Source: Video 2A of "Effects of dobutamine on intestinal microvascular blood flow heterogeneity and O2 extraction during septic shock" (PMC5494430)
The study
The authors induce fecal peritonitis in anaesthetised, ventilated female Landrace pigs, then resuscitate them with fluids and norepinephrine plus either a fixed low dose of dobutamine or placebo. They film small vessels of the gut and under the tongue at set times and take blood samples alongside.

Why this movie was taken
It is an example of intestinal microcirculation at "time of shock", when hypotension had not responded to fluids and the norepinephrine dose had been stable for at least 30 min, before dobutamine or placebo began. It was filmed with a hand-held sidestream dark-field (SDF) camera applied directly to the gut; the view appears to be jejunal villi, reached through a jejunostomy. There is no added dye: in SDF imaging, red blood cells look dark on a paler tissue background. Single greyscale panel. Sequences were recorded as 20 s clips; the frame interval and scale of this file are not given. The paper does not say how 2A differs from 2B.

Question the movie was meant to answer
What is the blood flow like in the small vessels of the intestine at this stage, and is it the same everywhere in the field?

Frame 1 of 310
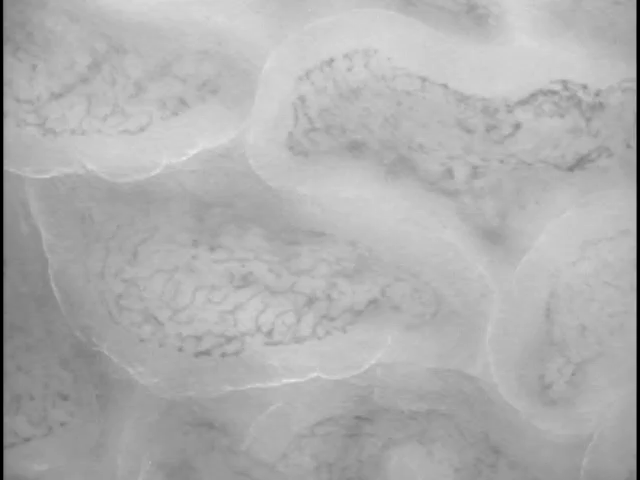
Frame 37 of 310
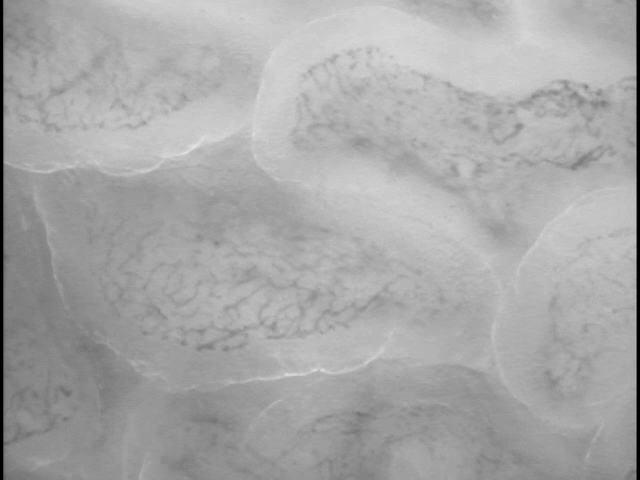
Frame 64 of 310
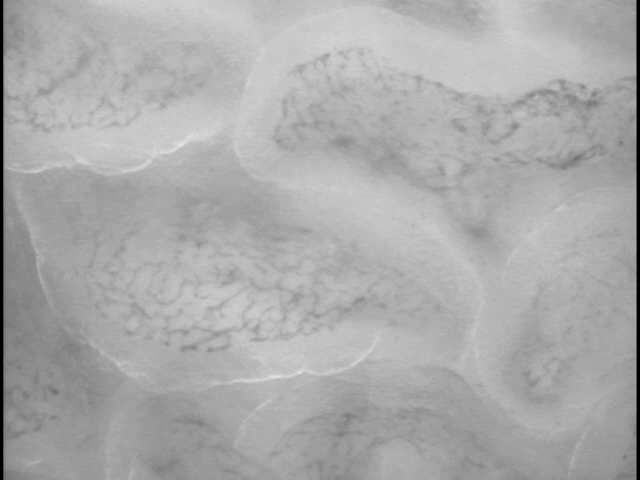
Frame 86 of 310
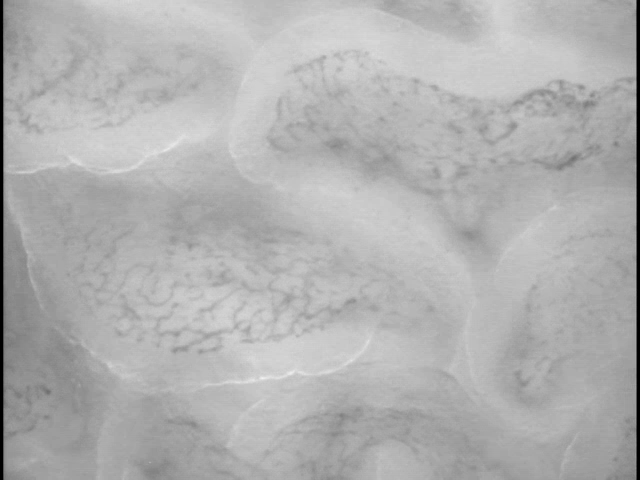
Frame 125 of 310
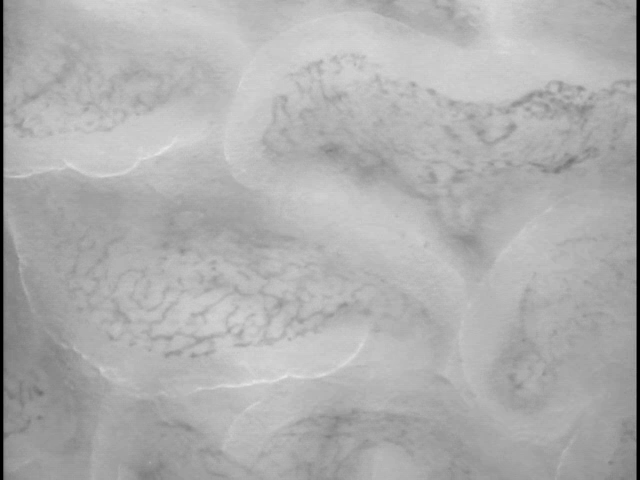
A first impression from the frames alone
The best-filled capillary mesh in the field is the one without detectable red-cell movement. Seen: the central villus keeps a dark, branching, joined mesh from first to last frame, and its loop and lower branches can be matched throughout. The earlier motion-corrected measurements put its vessel-to-tissue flicker at 0.95–1.06, against up to 1.3 and 1.65 in two neighbours. Known: capillary oxygen delivery depends on red-cell flux, not on the red cells merely present. Inference: filling and flow have separated between villi that share one arterial pressure, so a vessel-density score would rank the least perfused villus as the best. Possible causes include outflow block, stiff or aggregated red cells, lost driving pressure and probe compression. An evenly packed moving column remains an alternative.

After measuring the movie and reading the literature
A full but almost motionless gut villus
In one pig gut clip from septic shock, most capillaries of one blood-filled villus show almost no red-cell movement while a neighbour shows unsteady flow, which fits the stopped villi that the paper itself counts.

The claim was that the best-filled villus in this field is the one without red-cell movement. Three parts of it fail. The central villus is not motionless: one column creeps about 0.4 pixels per frame and a vessel at the narrow end flows. It is not uniquely quiet: only 3 of 22 elongated-villus segments and 1 of 10 lower-villus segments show directional movement. And it is not shown to be the best filled, because darkness and mesh density overlap with neighbours in different focus.

What remains is a contrast between two villi. After stabilising each and removing focus gain, 2 of 39 central segments pass both a flicker and a direction test, against 3 of 4 in the upper-left villus and 59 of 93 in the dobutamine movie 3A. With shorter segments, 10 of 72 central and 9 of 14 upper-left exceed a flicker ratio of 1.25. The upper-left villus shows slanted streaks whose speed changes, so its flow is real and unsteady. The right villus rests on one poorly focused segment.

The test has limits. Injected flicker as strong as in 3A was nearly always found, but clearly weaker flicker was missed by the threshold, and baseline villi in 1A pass the direction test in only 3 of 11 segments. An evenly packed moving column is therefore unlikely, not excluded.

Filling and flow do separate between clips: central and 3A villi have about the same mesh density and darkness but flicker ratios of 1.08 and 1.72-1.77. The other shock movie, 2B, also has dark, still vessels, though not in villi, and the four non-shock movies do not. The clips need not come from the same animal.

The cause is untested. Probe pressure, outflow block, stiff cells and low driving pressure cannot be told apart here. Progressive packing was tested and not supported, and the hint that edges keep moving while the core stops is only 2 of 9 against 2 of 30 segments.

The result is ordinary. The paper scores villi by flow, finds about 70-75% predominantly stopped at shock, relates stopped villi to oxygen extraction and discusses flowing capillaries beside stopped ones. The nearest other study, of dog jejunal villi in septic shock, found no significant group difference in total vessel density while perfused density fell. What is left is one illustrative villus.

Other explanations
Evenly packed moving column (about 15%). For: low-contrast or fast flow escapes the test. Against: similarly dark 3A vessels flicker above 1.5 in 73 of 93 segments; visible central gaps move slowly or stay.

Focus or tilt artefact making the villus contrast (about 5% for upper-left; likely for much of the right and elongated signal). For: jolts near frames 162 and 240; right-villus gain variation 0.33; 14 of 22 elongated segments exceed tissue flicker but only 3 also show direction. Against: upper-left flicker is vessel-shaped with slanted streaks.

Probe compression as cause of stasis (cannot be tested; perhaps 15% as contributor). For: contact can stop flow (established knowledge). Against: a neighbour flows under the same probe, and the paper scores sham villi as flowing.

Outflow block, stiff or aggregated cells, lost driving pressure: not separable here.

Progressive packing: not supported; darkening and brightening balance.

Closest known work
Nearest: PMC8245220 (opened). SDF of jejunal villi in canine septic shock: proportion perfused, perfused density and flow index fall, total vessel density shows no significant group difference. Same tissue, method and dissociation; differs in species and in group averages rather than villi in one field.

PMC3224481 (opened): review; stopped and intermittent capillaries close to well-perfused ones in sepsis.

PMC4298674 (opened): septic patients' ostomy villi; perfused density is total density times fraction perfused, velocity by space-time diagrams.

PMC6629784 (opened): same definition of perfused density, the standard guard against the density error feared.

PMC5494430 (source, opened): counts stopped villi at shock.

Left as new: only a one-villus illustration, with slow creep in an otherwise quiet mesh.

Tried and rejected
- Progressive packing. One gap closes, but vessel area darkened and brightened about equally from frames 0-40 to 200-238 (392 against 455 px strict; 704 against 1046 looser). Mean vessel darkness -3.33 to -3.29.
- Mesh correlation with the first 40 frames. Fell to 0.71, then 0.53 at the end. This runs against a strictly fixed pattern, but is confounded by tilt and focus and is higher in flowing 3A.
- Lag-1 shift correlation. Peaked at zero almost everywhere, even in flowing 3A: uninformative.
- Elongated villus as a flowing neighbour. Only 3 of 22 segments pass; kymographs are mostly jolts and focus except at the left tip.
- Central villus as the only still one. Rejected: lower 1 of 10 and elongated 3 of 22.
- Edge-versus-core split. 2 of 9 against 2 of 30: too few.

